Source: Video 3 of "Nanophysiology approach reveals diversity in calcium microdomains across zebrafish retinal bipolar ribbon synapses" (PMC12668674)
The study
The authors isolate rod bipolar cells from adult zebrafish retina, voltage-clamp the synaptic terminal with a patch pipette, and use confocal imaging with ribbon-targeted dyes to measure local calcium at single synaptic ribbons.

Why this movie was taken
It accompanies a comparison of ribbon labelling with calcium influx in one terminal. Left: TAMRA-RBP (magenta), a fluorescent peptide that binds ribbons; bright spots mark ribbons, and unbound peptide fills the terminal. Middle: Cal520LA-RBP (cyan, labelled Cal520L-RBP), a low-affinity calcium indicator on a ribbon-binding peptide, brighter when calcium rises. Right: overlay. The terminal is held at -65 mV and stepped to 0 mV. The movie is compiled from TAMRA images taken before the step and five calcium images before plus five during it; parts are looped, so many file frames repeat. Images are single and unaveraged; stated frame interval 407 ms. No clock is printed; real timing is unsure (the text gives both 100 and 200 ms steps). Scale bar 5 µm.

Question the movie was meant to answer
Does the calcium signal change with depolarization, where in the terminal, and how does it relate to the ribbons?

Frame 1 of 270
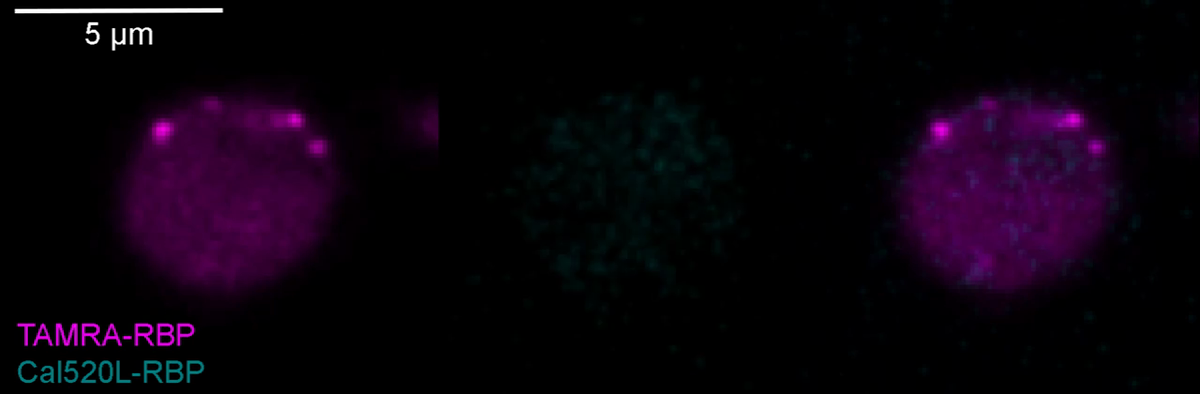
This is the synaptic terminal of a rod bipolar cell, about 5 µm across, apparently resting with its calcium channels mostly closed. In the intact retina, graded depolarization from the rod pathway opens voltage-gated calcium channels in the terminal membrane. In bipolar terminals generally, these are L-type channels clustered beneath ribbons, RIBEYE-based plates that tether glutamate vesicles near their release sites. Calcium is therefore expected to rise first and highest close to the ribbon base, then be buffered and diffuse inward.

TAMRA-RBP marks three clear ribbons and a fainter spot, all along one side of the terminal's edge, where ribbons would meet the plasma membrane; other ribbons may lie outside this optical section. Unbound peptide fills the cytoplasm and outlines the terminal. Each spot is blurred by the optics, so its width overstates the ribbon's size.

Cal520LA-RBP is dim and grainy throughout the terminal, with no hot spot at the labelled ribbons, as expected at -65 mV. Because the indicator has low affinity, this means calcium is low, not absent, and the speckle is probably noise in a single unaveraged image. The step to 0 mV will test whether calcium entry concentrates at these ribbons.

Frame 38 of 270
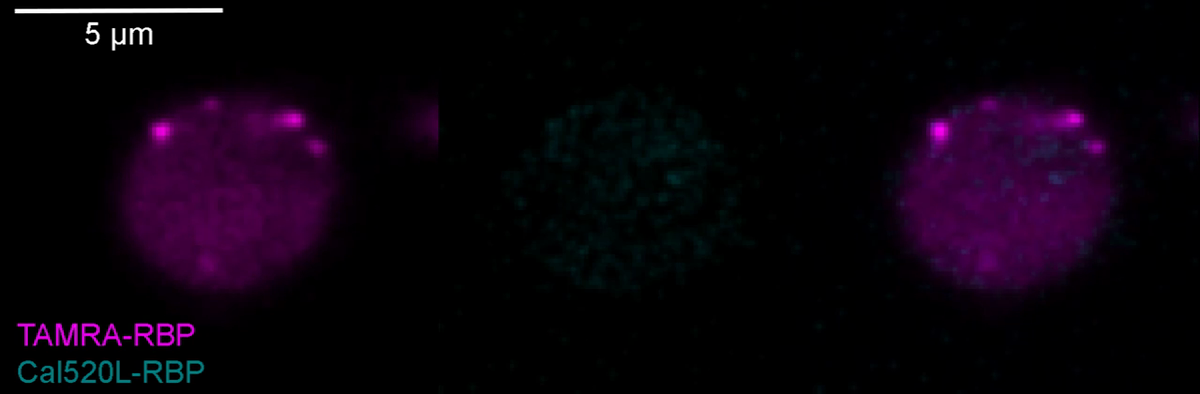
The terminal is still at rest: Cal520LA-RBP has not risen anywhere, consistent with calcium channels staying mostly closed at -65 mV. Most of the indicator's grains change position from one distinct image to the next. The slightly brighter grain now inside the terminal appears in one image only, so it is not evidence of calcium release from internal stores.

A faint Cal520LA-RBP enrichment does recur at the most strongly labelled ribbon. It is probably indicator bound to that ribbon at resting calcium, since it is weak and the other two clear ribbons hardly stand out. Resting calcium is therefore too low to light up the low-affinity dye at most ribbons, giving a dim baseline for the step.

The three clear TAMRA-RBP ribbons and the fainter spot hold their positions at the edge, as expected if they are anchored at active zones. Their small brightness changes probably reflect noise or slight focus drift rather than peptide binding or unbinding. A weak spot also recurs near the opposite edge, possibly another ribbon partly out of focus. Some file frames repeat, so this is only a few independent measurements.

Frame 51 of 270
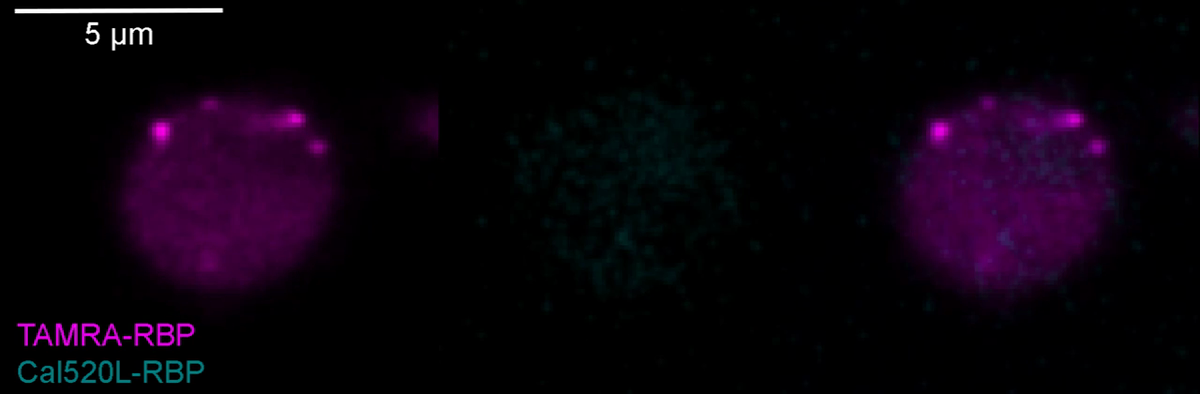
The terminal is still at rest, with no sign that its calcium channels have opened: Cal520LA-RBP stays about as dim as before and forms no strong hot spot at any ribbon. The small grain seen earlier inside the terminal is gone, and another of similar strength appears elsewhere, which supports reading both as noise rather than store release.

One feature is not noise. The indicator is denser in the cytoplasm inward of the two neighbouring ribbons, close to twice the level elsewhere in the interior, and it has been so in every distinct image since the start. TAMRA-RBP is dimmest in the same place. A lasting patch like this is not channel-driven entry, which should be strongest at the membrane beneath the ribbons. A cluster of organelles, perhaps mitochondria, that excludes one peptide and holds or mimics the other signal is one guess.

TAMRA-RBP shows the ribbons still fixed at the edge. One has a fainter tail along the membrane, possibly a second ribbon slightly out of focus. A flat baseline means that a sudden later rise could be read as calcium entering.

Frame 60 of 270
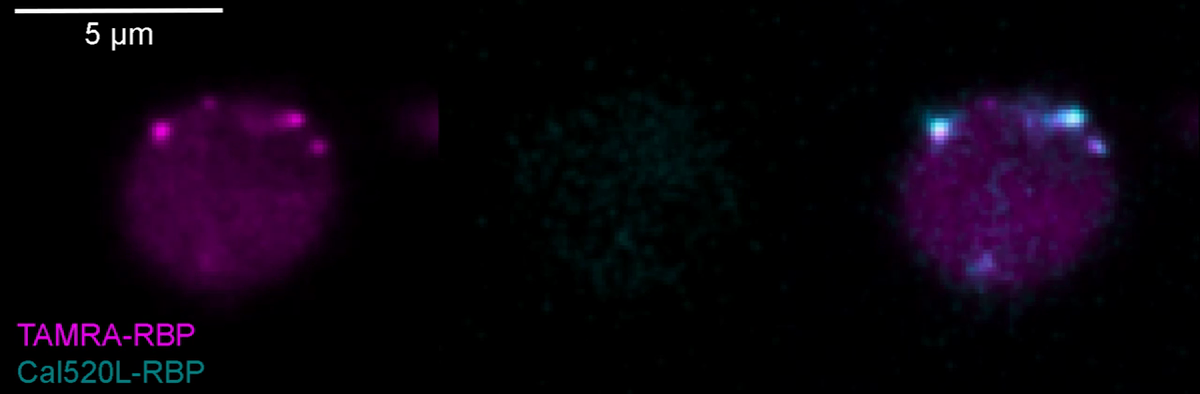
The terminal has now been depolarized, and calcium is entering mainly at its ribbons. In the overlay, Cal520LA-RBP brightens sharply at the two strongest TAMRA-RBP ribbons and more weakly at the third. The calcium panel still shows a resting image, so the panels are out of step. The step to 0 mV has probably opened L-type channels; in bipolar terminals these are held near release sites at the ribbon base (PMC3548577). Bound indicator also favours ribbons, but their dimness at rest means the rise needs calcium.

The calcium signal is centred on each clear ribbon to within about 0.05 µm, too close to say from this image on which side of the ribbon the calcium enters. The tail beside one ribbon lights up too, as does the weak spot near the opposite edge, strengthening the case that both contain ribbons. The faint edge spot does not respond above its surroundings; it may have few channels or lie out of focus.

Parts of the interior also look brighter than before. TAMRA-RBP hides weak calcium signal in the overlay, so the separate calcium panel is needed to judge how far calcium has spread.

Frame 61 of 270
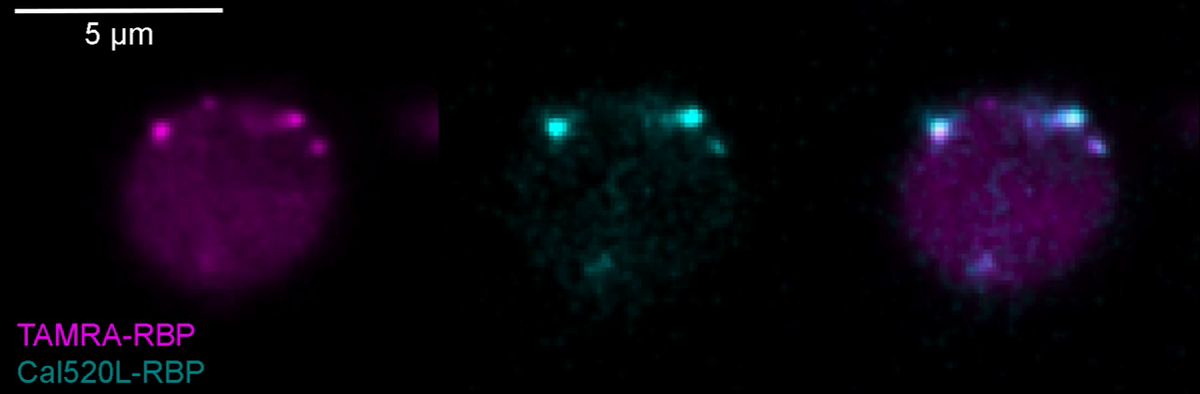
The calcium panel now shows the depolarized terminal: calcium is highest at the ribbons, but it has also risen throughout the cytoplasm. This is the image already in the overlay, so it is the same response and not a second wave. Cal520LA-RBP brightens strongly at the two prominent ribbons, less at their neighbour, and more weakly along the tail and near the opposite edge. Away from all of these, more than 1 µm from any ribbon spot, the interior is about 1.8 times its resting brightness. Its faint curved streak is no stronger than noise can produce in one image.

The two prominent ribbons reach at least 17 times the mean cytoplasmic signal, against about 2 times at rest. Entry at clustered channels would explain the hot spots, and calcium carried inward by mobile buffers would explain the weaker general rise. In photoreceptor terminals, weak buffering likewise lets calcium from ribbon sites fill the terminal, while strong buffering confines it (PMC4600400). Some interior light could also come from ribbons above or below this plane.

The weaker ribbon may have fewer channels, but it also carries less TAMRA-RBP. The two strongest spots are saturated, so their peaks cannot be compared.

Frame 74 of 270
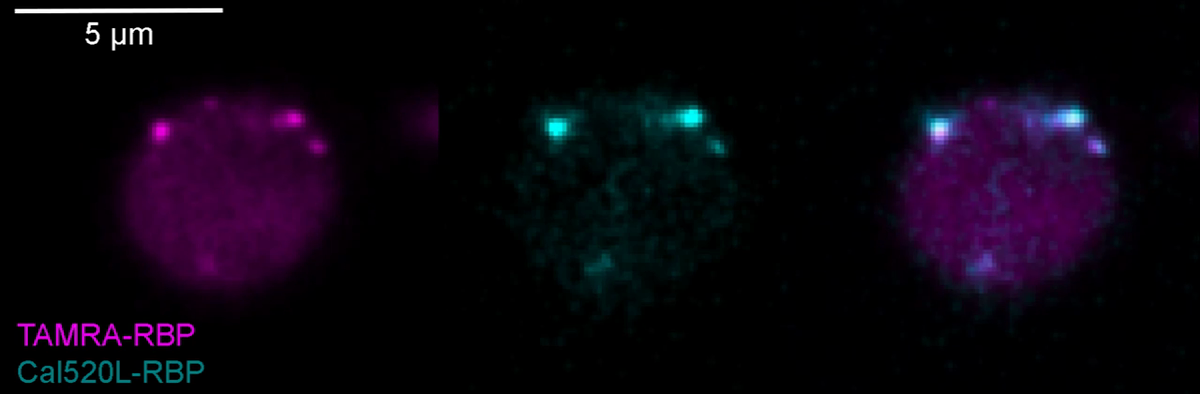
The depolarized terminal shows no new calcium response here. The Cal520LA-RBP image is the same one, grain for grain, so the steady hot spots do not show that the channels stay open or that calcium has stopped spreading.

Only TAMRA-RBP changes, to another image of the same ribbons, which stay at the edge and have shifted by less than about 0.05 µm between images. The tail beside one ribbon and the weak spot near the opposite edge are both present again. The recurrence of that weak spot, at a place where calcium also rose, supports a ribbon lying partly out of focus.

The TAMRA-RBP images were taken before the step, so they cannot rule out ribbon movement during it. Still, small shifts in ribbon position or focus would hardly light up several dim sites together with the cytoplasm between them, so calcium entry near the ribbons remains the best explanation.

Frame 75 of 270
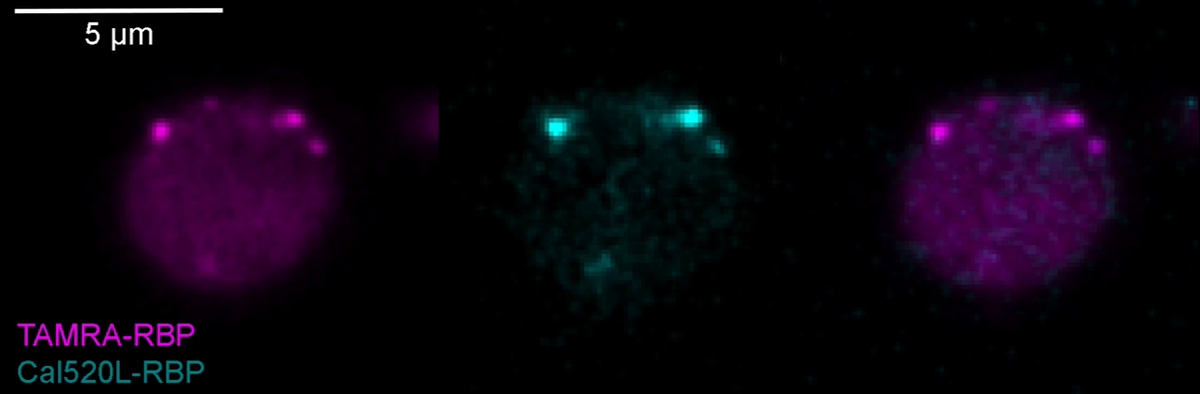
The terminal has lost its ribbon hot spots: the overlay drops to a new image in one file frame, while the calcium panel still holds the depolarized one. Because each image is held for many file frames, this abrupt change says nothing about how fast channels close or buffers, pumps and exchangers act. If the images are consecutive, the strong ribbon signal has collapsed within about 407 ms, as expected once channels close and local calcium diffuses away.

The terminal does not look fully back at rest. The indicator between and inward of the ribbons is brighter in this overlay than in the resting ones, although TAMRA-RBP masks weak signal, so the calcium panel must confirm it. If it does, calcium that entered at the ribbons is now spread through the cytoplasm.

The contrast is useful. TAMRA-RBP marks the same ribbons in the same places, yet Cal520LA-RBP is weak at even the brightest of them. Strong ribbon labelling alone does not produce the calcium signal, which argues against TAMRA bleed-through or simple accumulation of bound indicator, and supports depolarization-driven entry near the ribbons.

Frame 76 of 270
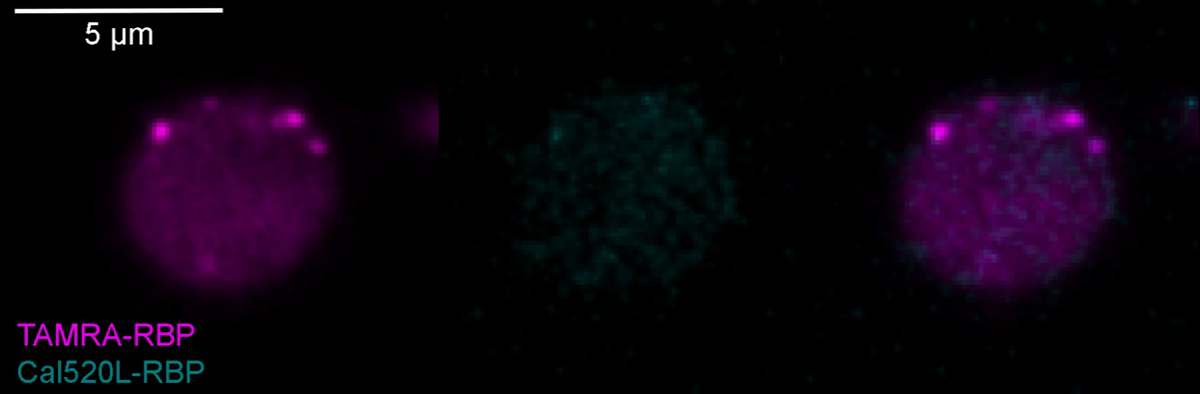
Calcium at the terminal's ribbons has fallen steeply, but the cytoplasm has not recovered. The calcium panel now shows the image after the response. Cal520LA-RBP has lost its bright spots at all three clear ribbons and the tail, yet the interior more than 1 µm from any ribbon is as bright as in the depolarized image, about 1.8 times its resting level. No resting image has been this bright, so this is probably the terminal after the step and not the movie returning to its baseline.

The two parts of the signal therefore separate. Ribbon calcium depends on open channels and collapses when they close, while calcium already spread through the terminal probably lingers on mobile buffers until pumps, exchangers or mitochondria remove it. The lingering rise is hard to blame on light from out-of-focus ribbons, because the ribbons are no longer bright. A change in detector gain is also unlikely, since the noise outside the cell is unchanged.

A weak spot remains at the most strongly labelled ribbon, where bound indicator could be reporting this residual calcium. The curved interior streak has gone. TAMRA-RBP shows the ribbons unchanged.

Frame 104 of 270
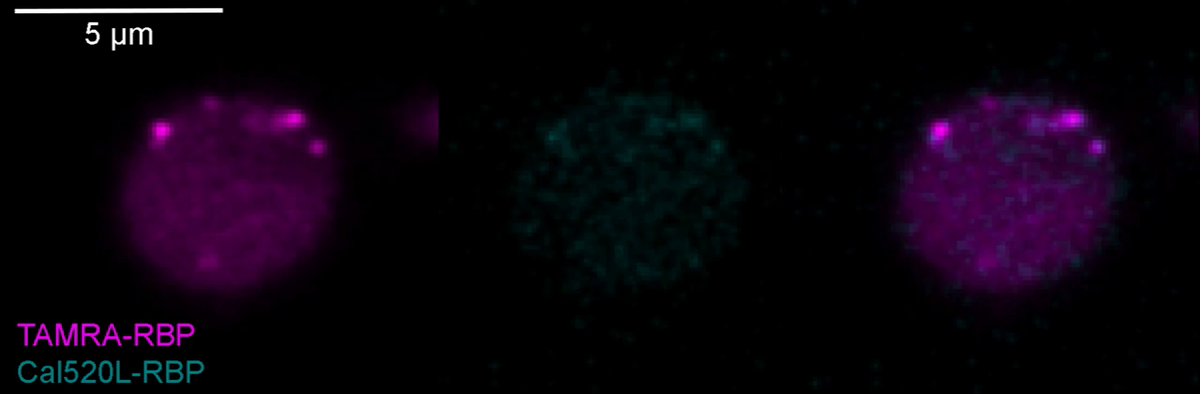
The terminal remains above rest, with residual calcium and no second wave of entry. In the new Cal520LA-RBP image the cytoplasm has dimmed slightly but is still about 1.6 times its resting level. All three clear ribbons stand out faintly, including the weakest. This is far below the 0 mV response but clearly stronger than before the step, when only the most strongly labelled ribbon stood out.

Indicator bound to ribbons would report the residual calcium as small bright spots, because more dye is concentrated there; that is probably the main cause. Two of the ribbons look brighter than in the preceding image although the cytoplasm is not, so single-image noise, or a few channel openings, may add to it.

At a 407 ms interval, a 100–200 ms step should affect only one image directly, so these dimmer images were probably taken after it. The cytoplasm's slow decline would then reflect removal of calcium by pumps, exchangers or mitochondria, which works far more slowly than the collapse at the ribbons. In rod photoreceptor terminals with weak buffering, a similar spread signal takes about two seconds to halve (PMC4600400).

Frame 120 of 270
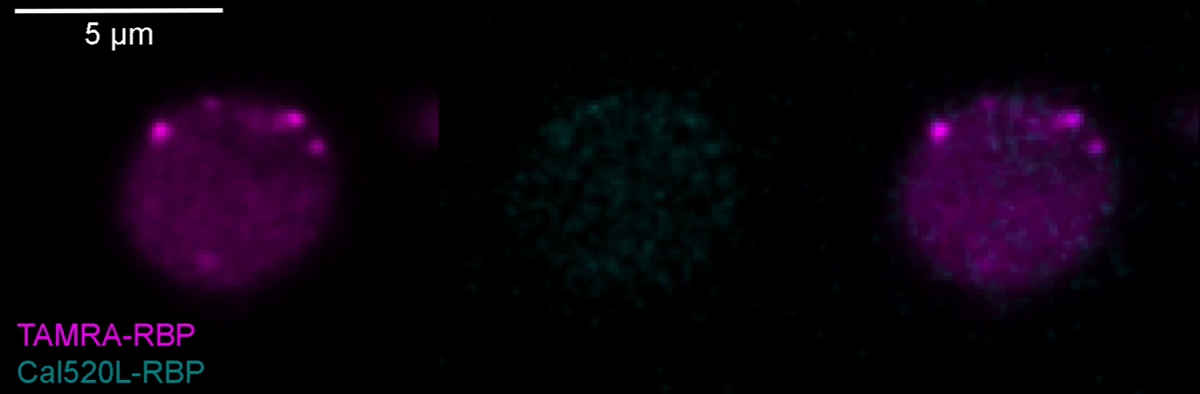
The terminal is still clearing calcium slowly. In the Cal520LA-RBP image now in the calcium panel, the cytoplasm has fallen only a little further, to about 1.5 times its resting level, and faint spots persist at all three clear ribbons. They are weaker at the two neighbouring ribbons than in the image before, but still above what those sites showed before the step. The newer image in the overlay seems to lack them, but TAMRA-RBP hides weak calcium signal at exactly those sites.

The ribbon spots recurring while the cytoplasm stays bright fits indicator bound at ribbons reporting calcium left over from the step. Chance noise would not keep choosing the ribbons. Reopened channels are not needed, since nothing approaches the response at 0 mV.

Faint streaks inside the terminal change from image to image, so they do not show calcium spreading inward or being released from stores. TAMRA-RBP still marks the same ribbons at the edge.

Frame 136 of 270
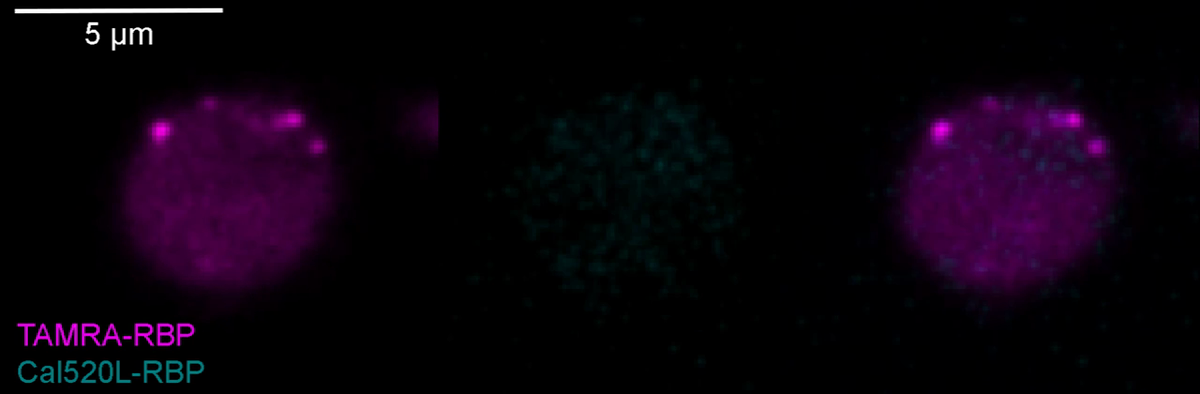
The terminal is shown back at rest, but this is most likely the movie starting over and not calcium being cleared. The calcium panel has returned to the very image that opened the file, with the cytoplasm at its resting level and the two neighbouring ribbons hardly standing out. The image just before it still had a bright cytoplasm, about 1.6 times rest, and faint Cal520LA-RBP spots at the three clear ribbons.

Since the response the cytoplasm has dimmed in small steps and then levelled off, so a fall to exact baseline between two images would be surprising. The count also fits: this image and the four that preceded the response make the five described before the step, and the response plus the four images after it make the other five.

On that reading the terminal has not recovered within the recording. Across those four images, spanning about 1.6 s if consecutive, near-ribbon calcium fell at once but the cytoplasm kept more than half of its rise. The persistent haze inward of the two neighbouring ribbons is visible again, as at the start. TAMRA-RBP shows the ribbons still at the edge.

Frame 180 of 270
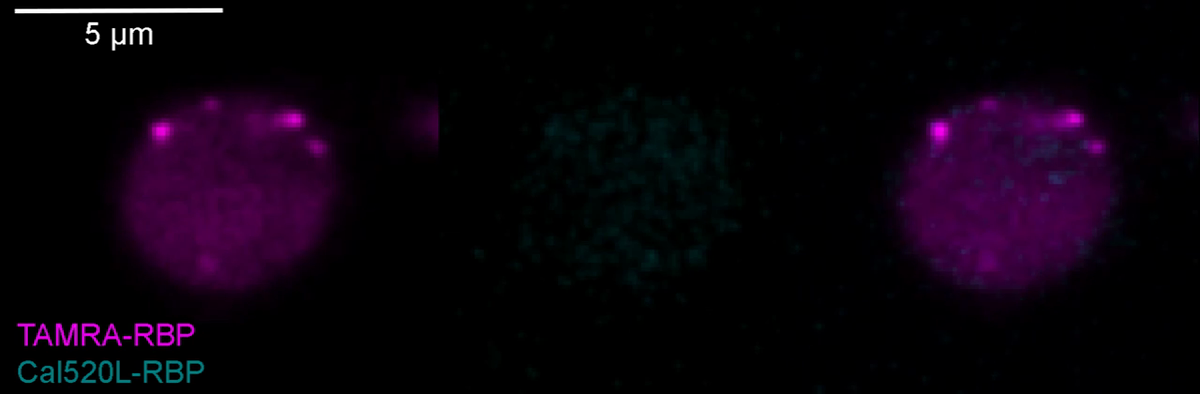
The terminal stays at rest through this interval, with no sign of channel opening: none of the successive Cal520LA-RBP images shows a strong hot spot at the ribbons, and the cytoplasm stays at its resting level. A faint patch near the opposite edge fades in the next image, and a small grain inside the terminal appears only in the newest overlay. Neither persists or spreads, as entry or store release might. These are the same images that opened the movie, so this is the baseline replayed and not a second resting period.

The haze inward of the two neighbouring ribbons is present in each of these images, in the calcium panel as well as the overlay, and is close to twice as bright as other parts of the interior. TAMRA-RBP is dimmest in the same place. Brightness that lasts through rest is not entry from the step. That cytoplasm may contain something that excludes TAMRA-RBP but gives signal in the calcium channel, perhaps a cluster of mitochondria, though this movie cannot identify it.

The ribbons stay at the edge, and any coming response should be the first one replayed.

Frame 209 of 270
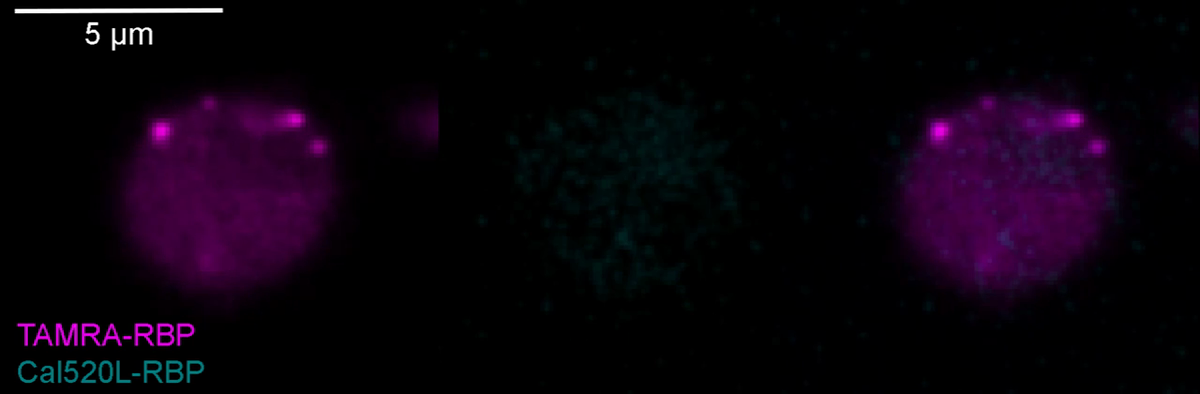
The terminal is still at rest, and no calcium entry is visible at its ribbons. Cal520LA-RBP shows only two distinct images here. The first has the small grain inside the terminal; in the second that grain is gone and a different one lies deeper toward the opposite edge. Store release is unlikely, as neither grain grows or spreads between images.

The haze inward of the two neighbouring ribbons is in both images. A patch that keeps its place and strength through the whole baseline is not channel opening, which should brighten the ribbons most, and they stay dim apart from a weak enrichment at the most strongly labelled one. Uneven indicator, or light from an organelle there, is more likely.

The same two images came just before the response in the first run, so this is the replayed baseline, now at its end. TAMRA-RBP shows the ribbons in place.

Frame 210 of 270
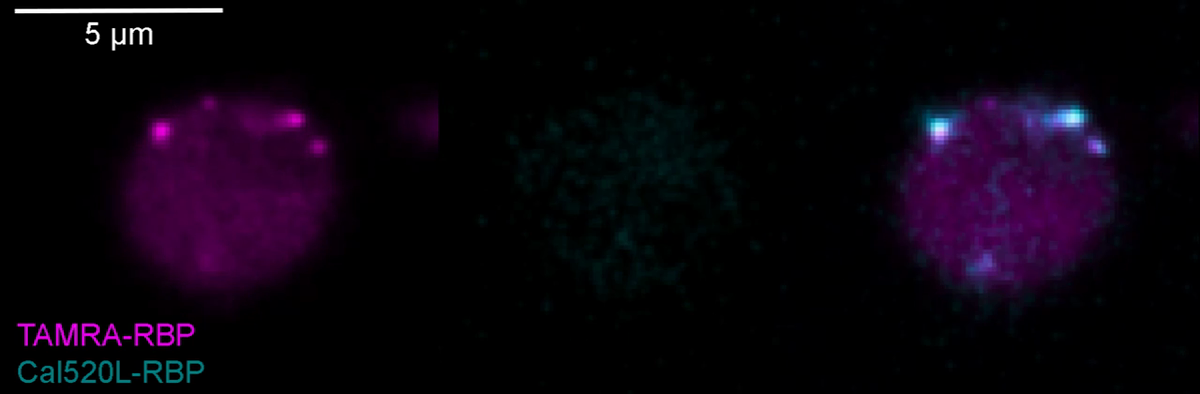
The terminal is shown depolarized again, with calcium raised mainly at its ribbons, but this is the first response replayed. In the overlay, Cal520LA-RBP lights the same two strong ribbons, the weaker neighbour, the tail and the patch near the opposite edge, while the calcium panel still lags at rest. Even the faint curved streak inside returns, so this is no independent evidence that the streak is real or that the terminal responds reliably to a second step.

The response recurs 150 file frames after its first appearance, which fits ten images held for about 15 frames each. Five of them, with a dim cytoplasm, come before the response; the response and the four brighter images after it make up the rest. The first run simply opened one image into this series.

The order matters for the biology. The images that followed the response were not resting ones: near-ribbon calcium fell steeply by the next image, within about 407 ms if they are consecutive, while the cytoplasm stayed well above baseline through all four.

